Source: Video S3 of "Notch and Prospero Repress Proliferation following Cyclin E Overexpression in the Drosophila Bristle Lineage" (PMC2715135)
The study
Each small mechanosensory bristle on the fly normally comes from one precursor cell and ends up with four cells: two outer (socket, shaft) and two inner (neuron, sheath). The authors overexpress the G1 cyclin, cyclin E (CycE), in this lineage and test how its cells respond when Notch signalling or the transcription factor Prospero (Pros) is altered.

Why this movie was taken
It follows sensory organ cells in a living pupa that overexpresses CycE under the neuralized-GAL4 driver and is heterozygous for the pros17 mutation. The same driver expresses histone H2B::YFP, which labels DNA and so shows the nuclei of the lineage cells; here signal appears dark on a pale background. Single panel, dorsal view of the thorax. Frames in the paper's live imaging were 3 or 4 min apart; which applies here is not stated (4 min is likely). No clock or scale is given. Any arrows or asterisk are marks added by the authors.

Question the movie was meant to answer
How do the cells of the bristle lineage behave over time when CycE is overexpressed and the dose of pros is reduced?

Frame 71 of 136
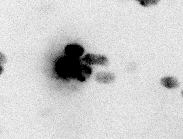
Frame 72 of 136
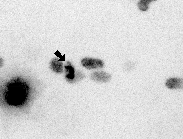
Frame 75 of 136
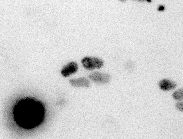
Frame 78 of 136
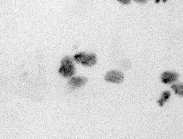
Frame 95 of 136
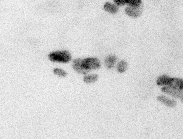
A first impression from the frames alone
Both inner cells of one organ divide again, eight frames apart. Seen: the detached inner nucleus forms a plate and separates into two masses (80-82), then the other gives two touching masses (88-89). Both are arrowed by the authors and all four daughters persist. The notes followed no CycE-only organ in which both inner cells divided. Inference: with half the Pros dose, the inner cell that normally resists CycE, perhaps the sheath cell that retains Pros, is also released. The delay could mean that residual Pros slows this cell. One organ cannot establish the genotype's effect.

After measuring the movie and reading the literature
Both inner bristle cells divide once more
In the one fly bristle organ that could be followed here, with excess cyclin E and only one normal copy of the prospero gene, both the neuron and the sheath cell divided again, exactly as the authors show for this same organ in their own figure.

Two things could not be tested here: whether half the dose of pros causes the second inner division, and why that division comes later. The movie has one scorable organ, and the other two movies have different genotypes.

What can be seen is clear. In this pupa the bristle lineage makes excess cyclin E. A small precursor divides at frames 51-53 and gives two pale inner nuclei; one overlaps an outer nucleus at 54-61 and is recovered at 62. The glial cell condenses and leaves the organ, and an outer cell makes its own extra division at 72-74. The right inner nucleus then forms a plate at 80 and is two masses at 81. The left inner nucleus condenses at 88, is two touching masses at 89 and two separate ones at 90. So 2 of 2 inner cells divide in 1 of 1 organ, eight frames apart, about 32 minutes if frames are 4 minutes apart. The last frame has four small and three large nuclei.

The signal measurement is mixed. The first daughters hold 94% of the parent's signal, but the plate reads 30% low and the second pair reads 31% above its parent. The visible condensation and splitting carry the claim.

In Video S2, with cyclin E alone, 2 of 4 organs show one inner division and 0 of 4 show two. The control organ is filmed for only 20 frames after its inner precursor divides, too short to serve as a negative.

The paper already reports all of this. Figure 5B is the same organ, with the neuron dividing in panel 3 and the sheath cell in panel 4, and staining that identifies two neurons and two sheath cells. The text counts both inner cells dividing in 24% of 25 filmed lineages and names this video as the example. Figure 6A gives sheath division in 0% of 81 lineages without the mutation and 19% of 70 with it; 63% of those 70 had no extra inner division, so the effect is partial. The first reader's proposed count and staining were mostly done in this paper.

Only the delay is left. Residual Pros, Notch activity, cyclin E level or ordinary sister-cell timing could each produce it, and one organ cannot choose. Figure S1F shows one pros17/+ organ in which the Pros-positive nucleus looks darker for cyclin E, but a cyclin-E-only organ also has a strong one, and the authors report no correlation. The nearest other paper opened concerns Pros and Cyclin E in embryonic neurons. The observation is correct and the interpretation agrees with the authors' data, but it is not new.

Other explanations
1. Wrong parent cell (glial cell, outer cell, or a second neuron round). For: one inner nucleus overlaps an outer one at 54-61. Against: the glial cell condenses and leaves at 61-68, the outer cell's division is separate at 72-74, each inner nucleus splits in the open, and final staining gives 2 ELAV and 2 Pros cells. About 3%. 2. Fragmentation or passing debris. For: bright debris crosses the field and signal is not steady. Against: plate or paired masses, then decondensed daughters to frame 136. Under 2%. 3. CycE alone suffices. For: sheath duplication occurs without pros17 in 1% of clusters, and in 4% with hs-numb. Against: 19-26% with pros17/+. About 7%. 4. More CycE in the sheath cell of pros17/+ organs. For: in the single Fig S1F' example the Pros-positive nucleus looks darker for CycE than most of its neighbours, and CycE is stronger in pros-null clones. Against: the authors report no correlation between level and division, and a CycE-only organ (Fig S1B') also shows a strong Pros-positive nucleus. This could be a route by which Pros acts; not tested here. 5. The delay is ordinary neuron/sheath timing, Notch or chance. For: lowering Notch raises sheath division to 62% of 26. Not separable with one organ; about 80% together.

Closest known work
PMC2715135 (source, opened): same organ, same event, cells stained and lineages counted. Left as new: only the unstated 8-frame interval in one organ, which is not a finding. PMC9359583 (opened, passages only): embryonic CNS; Pros lowers Cyclin E in neurons and helps keep them post-mitotic, and excess CycE gives extra MP2 divisions; related logic, other tissue, no sheath cell. PMC3084296 (opened, but only a reference passage returned; abstract): transient Pros promotes cell cycle exit of larval neurons through Dacapo; other lineage. PMC2574411 (abstract only): Notch response and S phase in this lineage, not Pros.

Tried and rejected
Neighbouring organ as a second case: divisions at 77-79 and 81-82 but parents leave the frame. Global thresholding merged nuclei. Signal conservation as a test: passes for the first division (94%), not clean for the second (131% of frame 87) or for frame 80, so used as support only. Control movie as a negative: rejected because it ends too early. CycE-only delay between two inner cells: no organ has two inner divisions (0 of 4).

